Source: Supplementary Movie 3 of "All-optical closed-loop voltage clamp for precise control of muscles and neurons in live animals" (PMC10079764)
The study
The authors build a closed-loop optical system for excitable cells. A camera reads a fluorescent voltage indicator, and software adjusts the colour of light sent to two opposing light-gated channels. They test it in C. elegans muscles and neurons and in rat neurons.

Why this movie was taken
It tests the system on a spontaneously active organ, the pharynx, a muscular feeding pump. An immobilised live worm expresses QuasAr2 and BiPOLES in pharyngeal muscle; worms were treated with serotonin to induce pumping. Grey image: QuasAr2 fluorescence (637 nm excitation; brighter when depolarised) in the terminal bulb, which contains the grinder. Labels mark grinder open or closed and the calibration and clamping phases. Bottom trace: optical voltage signal. Top colour-coded trace, during clamping: monochromator wavelength (400-600 nm range; blue drives hyperpolarising GtACR2, orange drives depolarising Chrimson). Clamp target: 0% fluorescence change. Acquisition was up to 100 frames per second; playback speed and scale are not given.

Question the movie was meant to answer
How do the voltage signal, the light colour and the grinder behave during calibration and during clamping?

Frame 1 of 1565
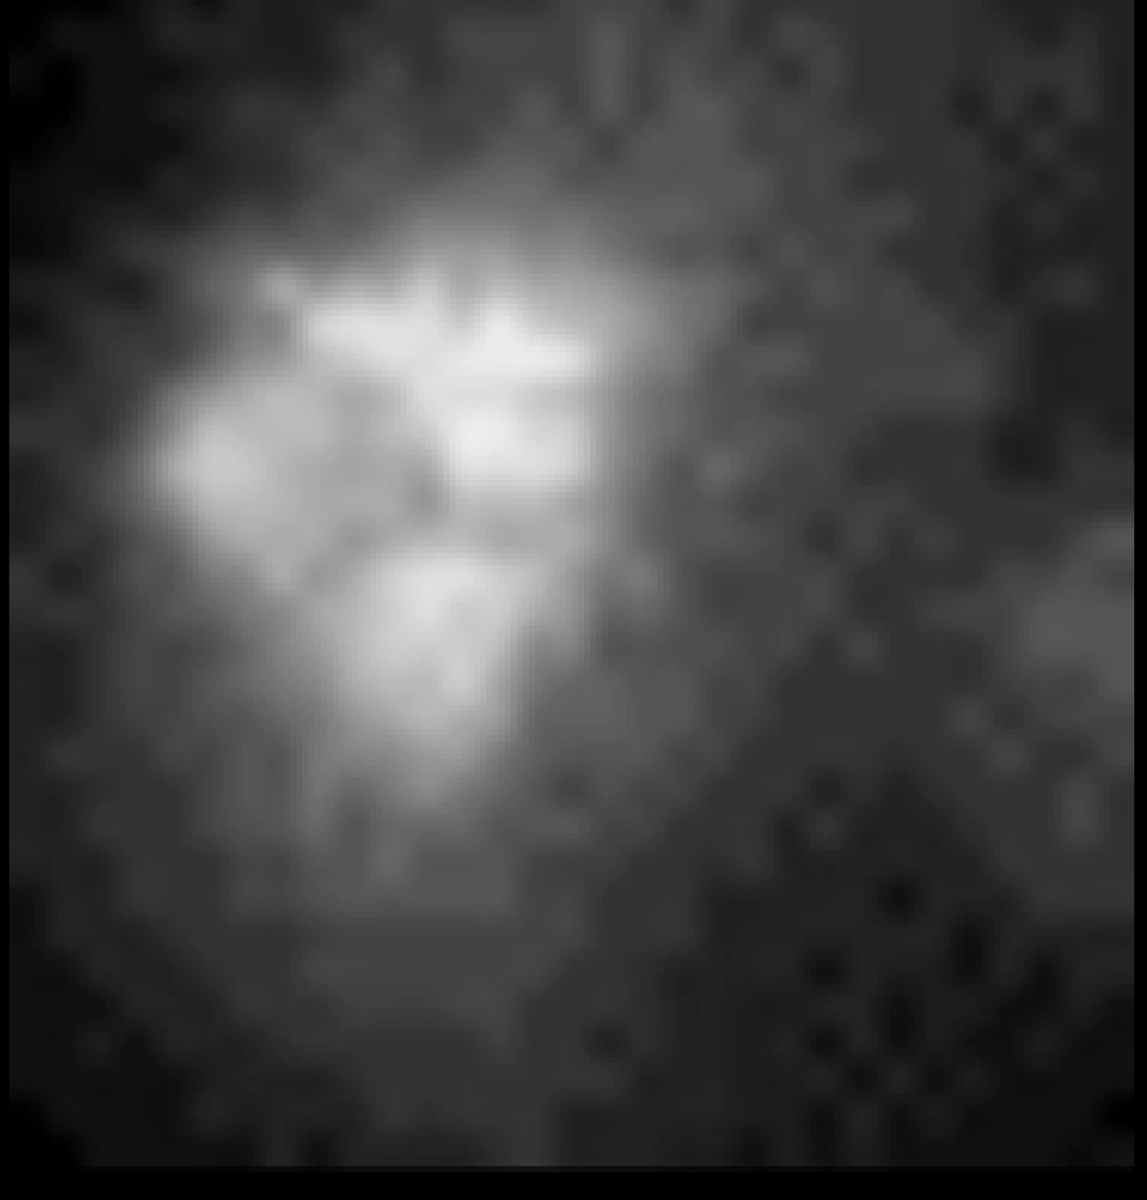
The terminal bulb is the rear chamber of the worm's feeding pump, a ring of electrically coupled muscle cells around a lumen lined with cuticle, where the grinder crushes bacteria. In the pharynx generally, each pump is driven by a long, plateau-shaped action potential carried largely by calcium. Depolarisation makes the radially oriented muscle contract and pull the lumen and grinder plates apart; repolarisation by potassium current lets them return. Serotonin, given here, mimics the food signal and promotes repeated pumping, largely through pharyngeal motor neurons. QuasAr2 in the muscle membrane reports the voltage, while BiPOLES gives the software two opposing handles: GtACR2, an anion channel, and Chrimson, a cation channel. The experiment asks whether feedback can oppose each action potential fast enough to hold the voltage near baseline, and whether the grinder then stops moving.

At this moment the bulb muscle expresses QuasAr2 strongly but unevenly, shining as several lobes around dimmer gaps; the central gap is probably the lumen and grinder, where there is little muscle membrane. Brightness differences between lobes probably reflect indicator amount and focus as much as voltage. With no trace or grinder label yet, one frame cannot tell whether the muscle is resting or mid-pump.

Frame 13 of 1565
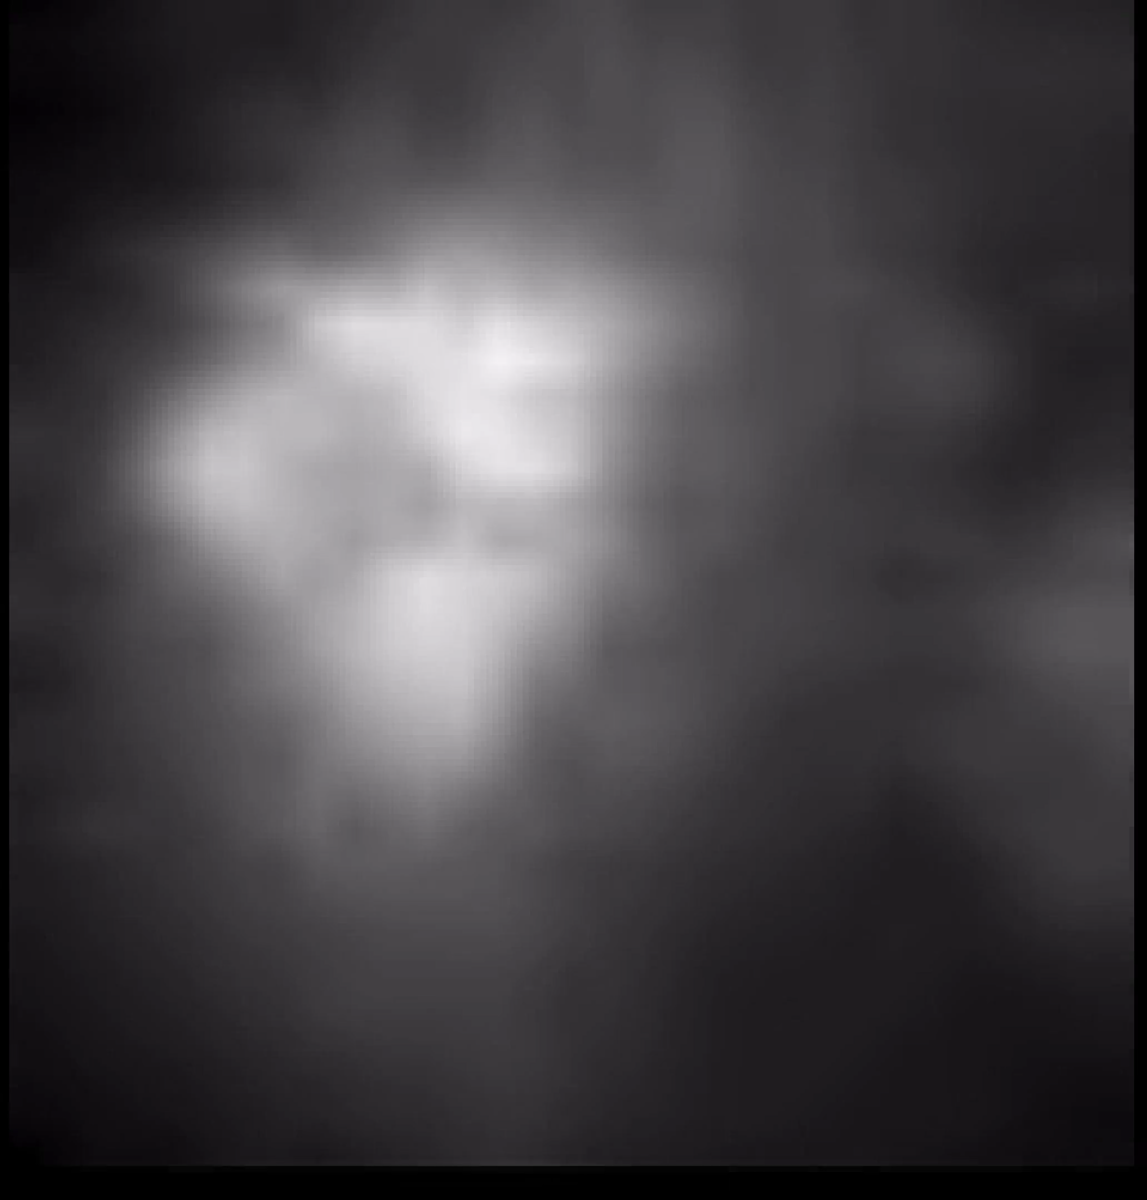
The terminal bulb shows no physiological change here because the movie holds essentially one image: the lobes and the dimmer centre, presumably lumen and grinder, are the same in both frames, apart from a smoother texture added by video compression. The unchanged picture therefore says nothing about whether the muscle is quiet, since no biological time appears to have passed.

The bulb's pump phase remains unknown. A single still cannot separate a muscle resting between action potentials from one caught partway through a beat. It also cannot test whether the bright and dim lobes follow voltage together, as electrically coupled cells should, so the reading that lobe differences mainly reflect indicator amount and focus stays a guess.

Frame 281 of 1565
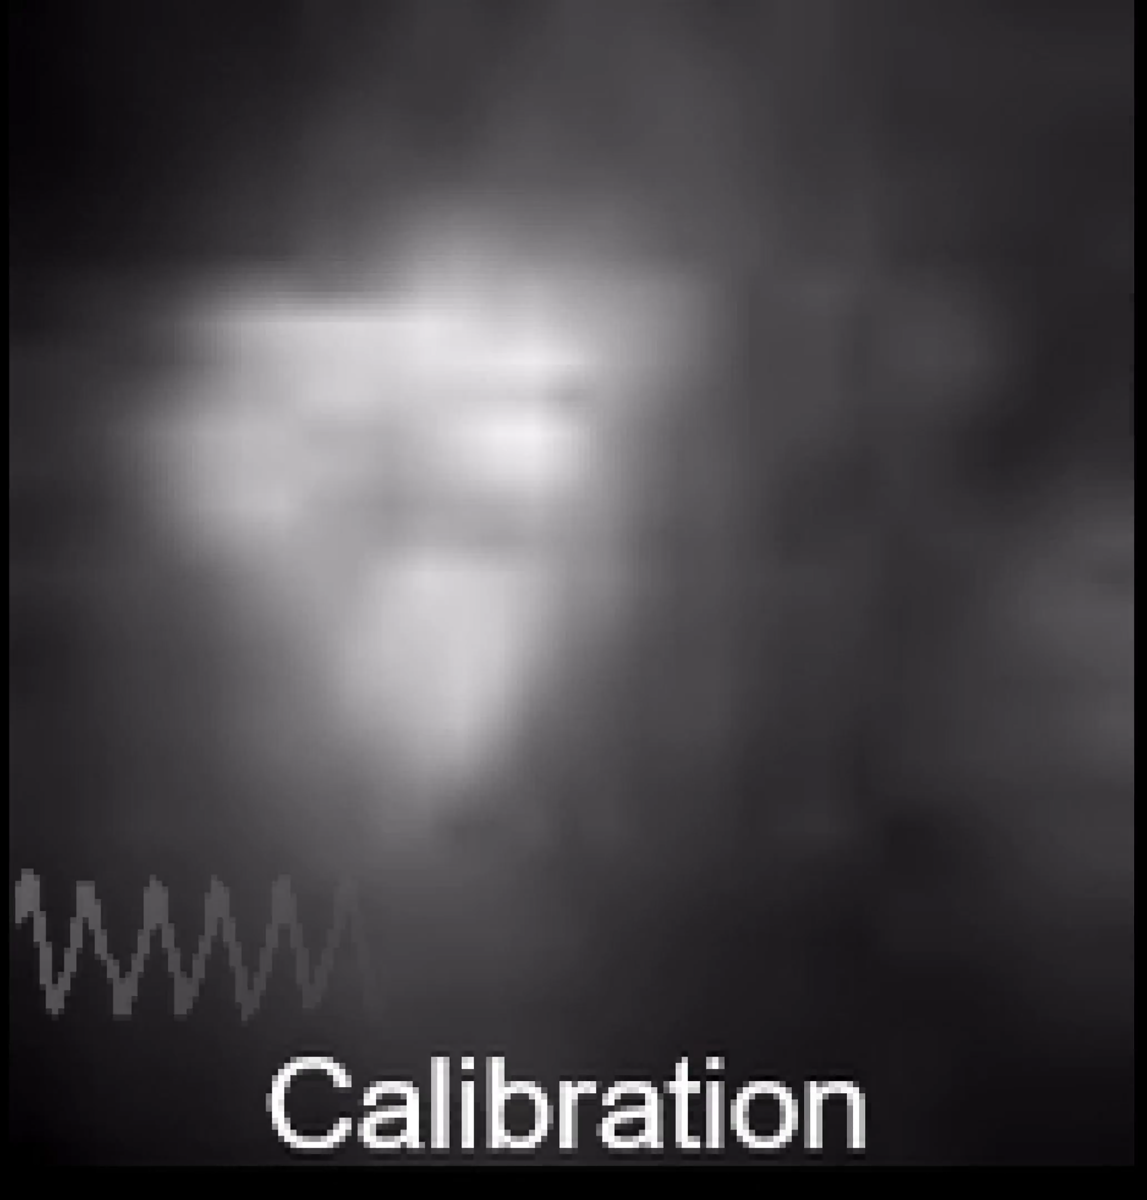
The terminal bulb first goes through a slowed, labelled grinder movement and then settles into rhythmic pumping. In the slowed part the muscle starts bright with its lobes close together, then dims while the structures on either side of the centre move apart; the held image is labelled grinder open. On the return they come together first, while still dim, and the lobes brighten afterwards; that held image is labelled grinder closed. Contraction should open the grinder, so it is notable that opening goes with falling QuasAr2 signal. In paced pharynxes the grinder reaches its greatest displacement at the end of contraction (PMC4585839), so motion probably lags voltage here, although movement and focus may also dim the lobes.

During calibration the muscle dims and recovers across all lobes together, as expected if gap junctions keep the cells in step. The trace shows about five swings of similar height with near-complete returns, but it is drawn in faster than the bulb beats, so it gives no rate yet. Serotonin-driven pumping is the likely source of the rhythm; no wavelength trace is shown, so light-driven swings through BiPOLES cannot be excluded. Calibration presumably gives the software its signal range.

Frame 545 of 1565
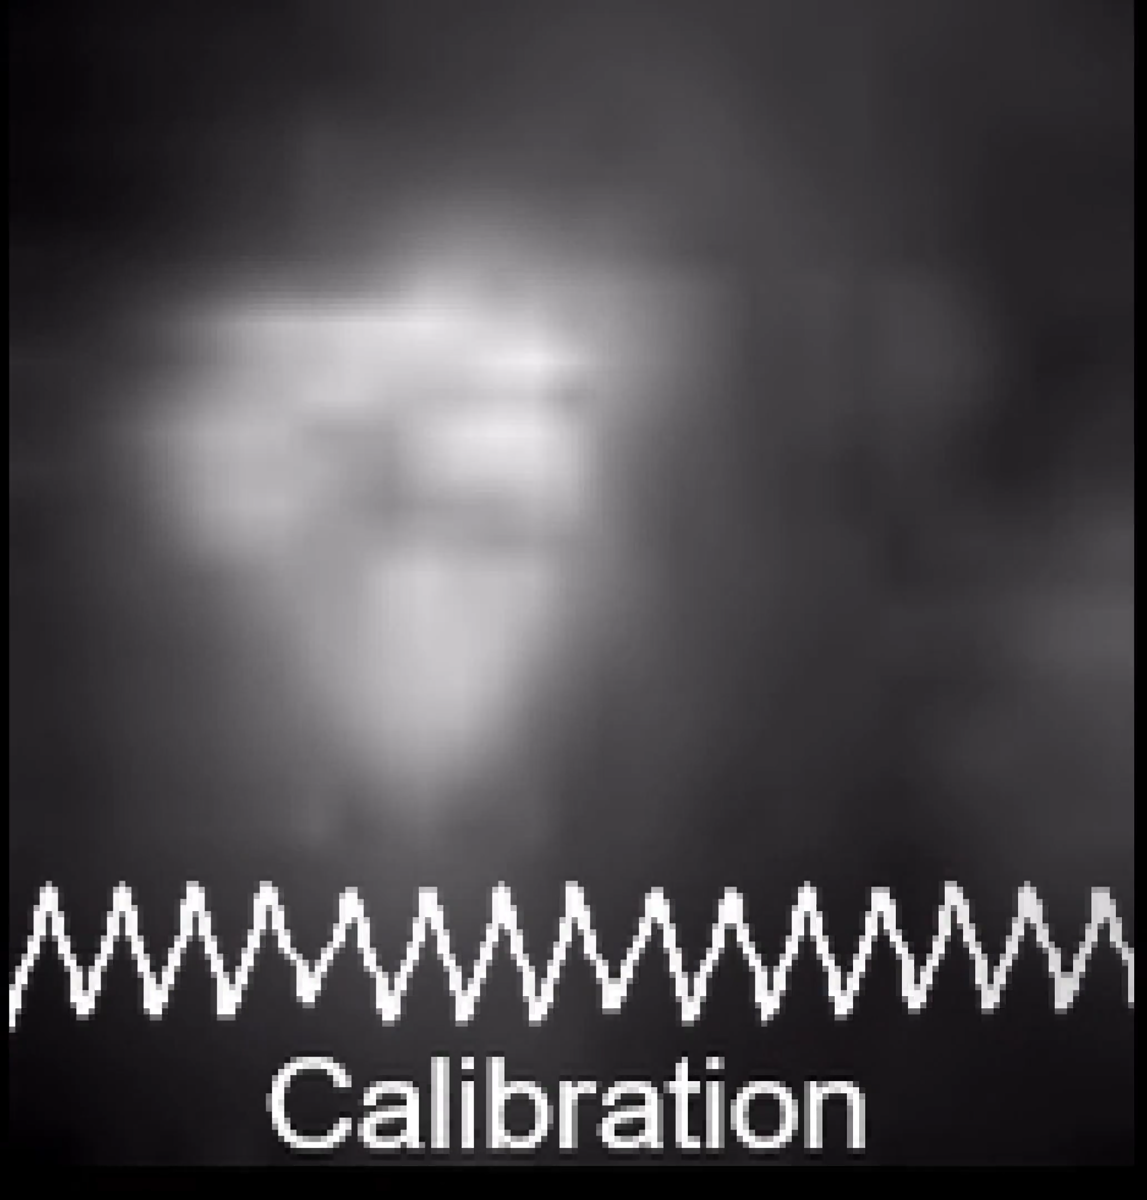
The terminal bulb is still pumping steadily. The calibration trace holds about fifteen voltage swings with nearly constant peaks, their height down by only about a tenth, and each beat of the muscle takes about twelve frames. Two troughs are shallower. The muscle may have repolarised less completely there, but coarse sampling could also have missed the true minimum.

Within a beat, the lobes are brightest in the arrangement labelled grinder closed. They then dim as the tapering lobe narrows and the centre rearranges into the open pattern, regain the closed shape while still dim, and finally brighten again. Opening therefore trails the bright, presumably depolarised peak by about a quarter of a cycle and overlaps the fall in signal, as expected if contraction outlasts the voltage peak. In the pharynx generally, the potassium channel EXP-2 ends the plateau rapidly, but here the rise and fall take about equally long and no plateau is resolved, so the recording does not show that fast step. Since the dimness outlasts the shape change, motion alone probably does not explain it, though it likely contributes. With no wavelength trace, optical drive cannot be excluded.

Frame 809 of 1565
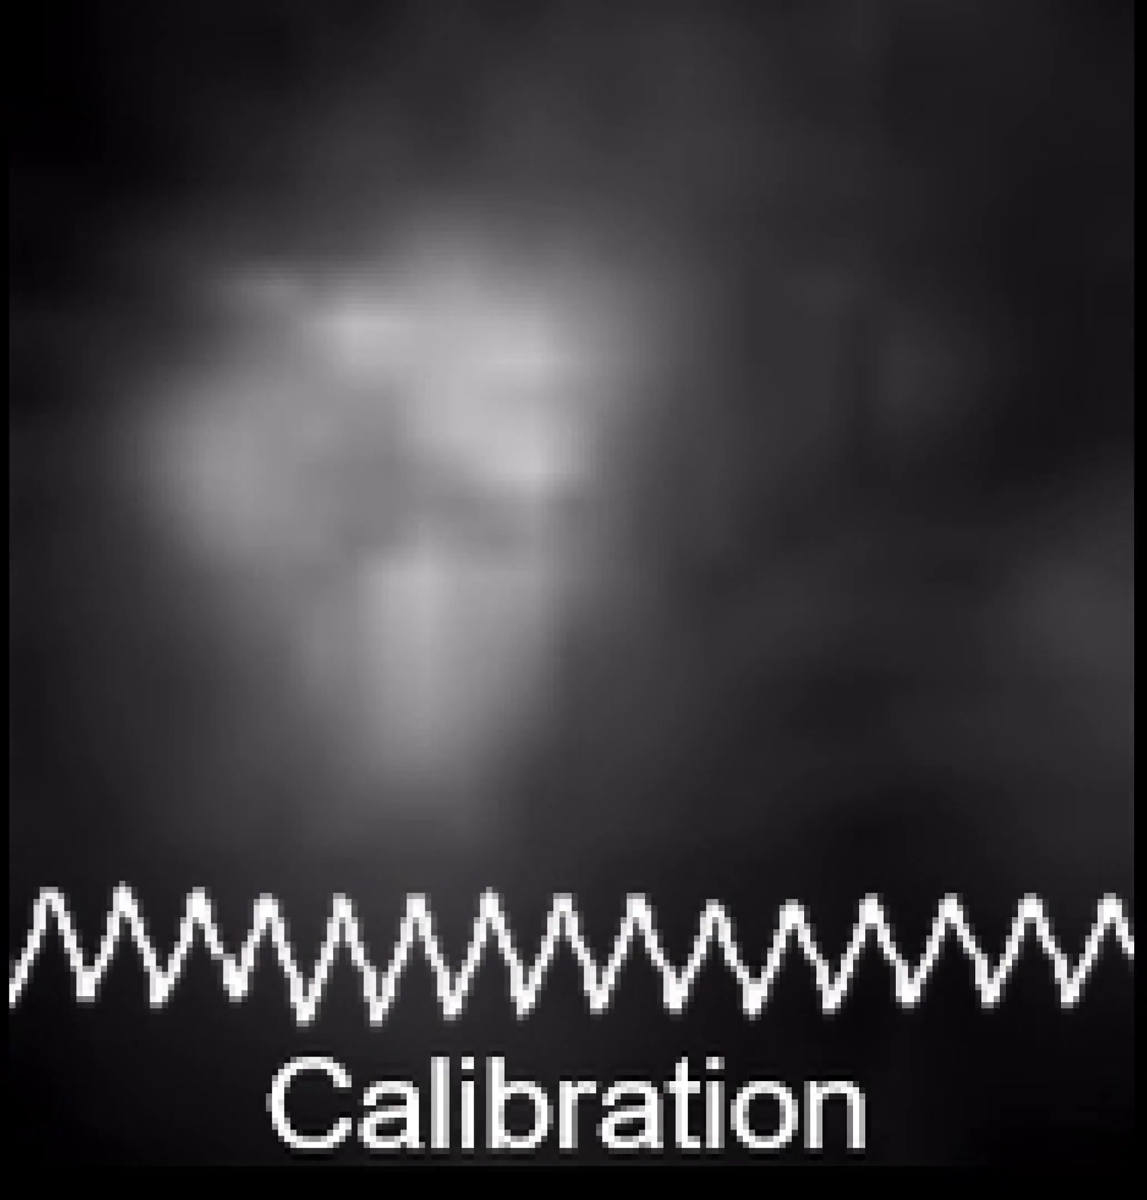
The terminal bulb muscle is still firing and pumping without missed beats, but the rhythm has eased: the newest cycles are spaced slightly wider than most earlier ones, and the voltage swings are modestly smaller, apart from a run of beats with deeper troughs. Each beat still remodels the lobes around the centre, so contraction remains coupled to excitation and any slowing is mild, but the shift toward the open-grinder pattern is about a quarter smaller than before. Probable causes are slight variation in serotonin-driven pacing or early fatigue. QuasAr2 is about a twentieth dimmer in both the bright and the dim phase of the beat, so bleaching probably contributes. Bleaching could shrink the signal if the trace is not fully normalised, but could not lengthen the cycles. The smaller swings therefore need not mean smaller action potentials.

The newest trace point does not match the muscle image beside it: the lobes are brightest when that point lies near a trough. The plotted signal trails the image by more than one beat, so the beat's order has to be read from the lobes themselves. There, opening still follows the bright peak. Clamping has not begun, so this rhythm still serves as the reference.

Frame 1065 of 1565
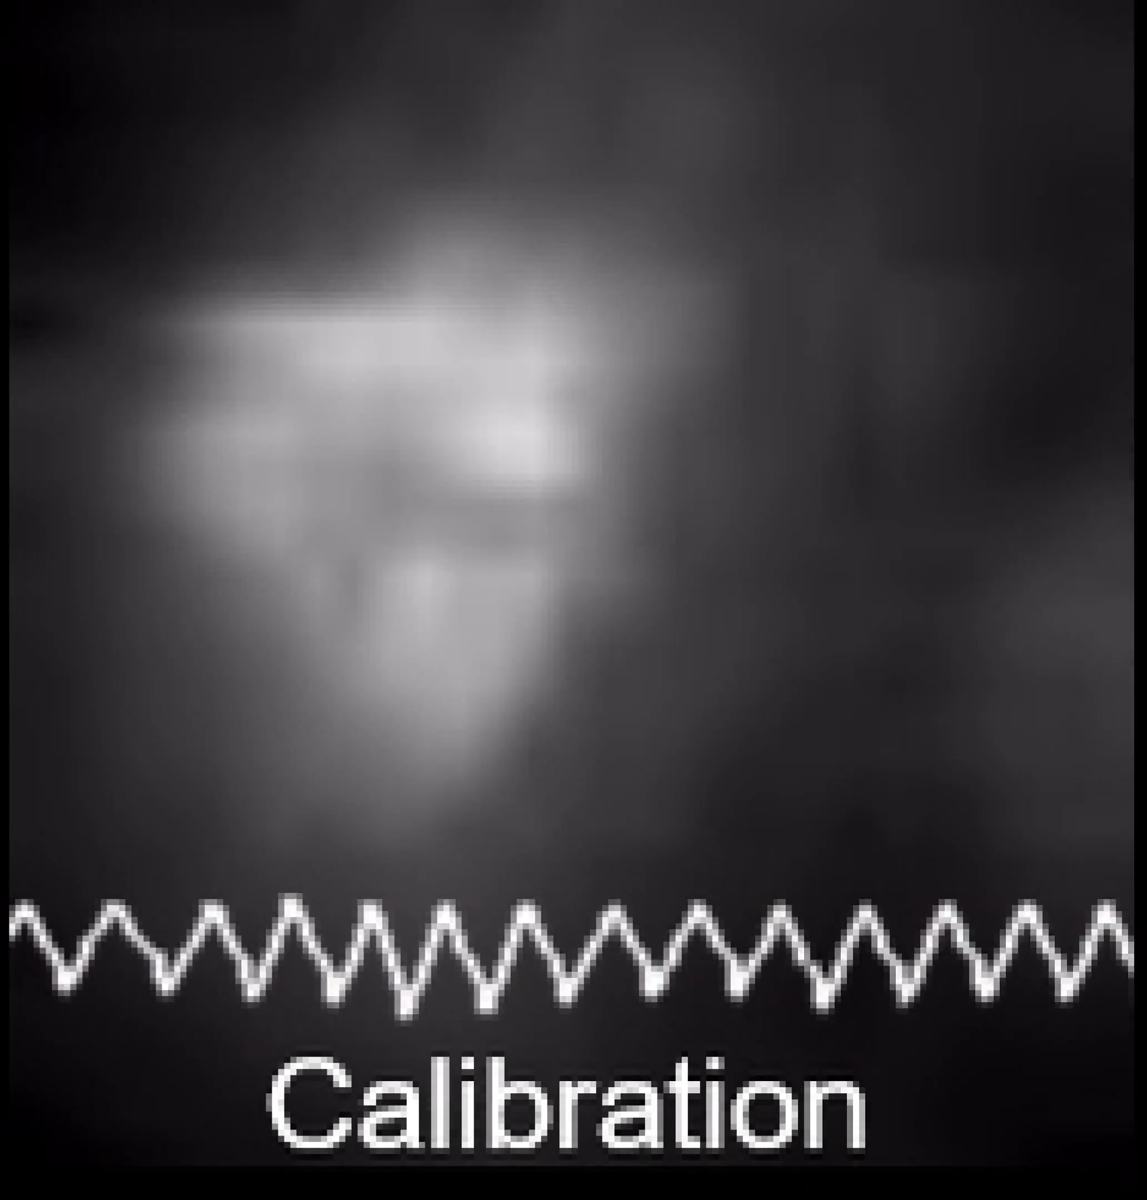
The terminal bulb muscle is still pumping, but its pacing has become slower and less even. The average cycle is roughly a tenth longer than before. One recent upstroke stalled partway before completing, and long beats followed, then a brief run of faster ones with deeper troughs before the rhythm settled. Fluctuating motor neuron drive or slower recovery of pacemaking between action potentials could explain this. The stall is also present in the muscle itself, as one prolonged bright phase, so it is not a drawing fault.

The optical swings are now about a quarter smaller than when calibration began. QuasAr2's bright phase has dimmed by another twentieth or so while its dim phase has hardly changed. Bleaching should lower both in proportion, so it cannot account for all of the loss; smaller voltage excursions or altered motion could contribute.

The irregular beats show that the plotted signal trails the image by about 32 frames, or two and a half beats. After allowing for this, trace and lobe brightness agree closely, and the grinder-open pattern still peaks about a quarter of a cycle after the bright peak. Calibration continues, so this variability is part of the baseline that clamping must overcome.

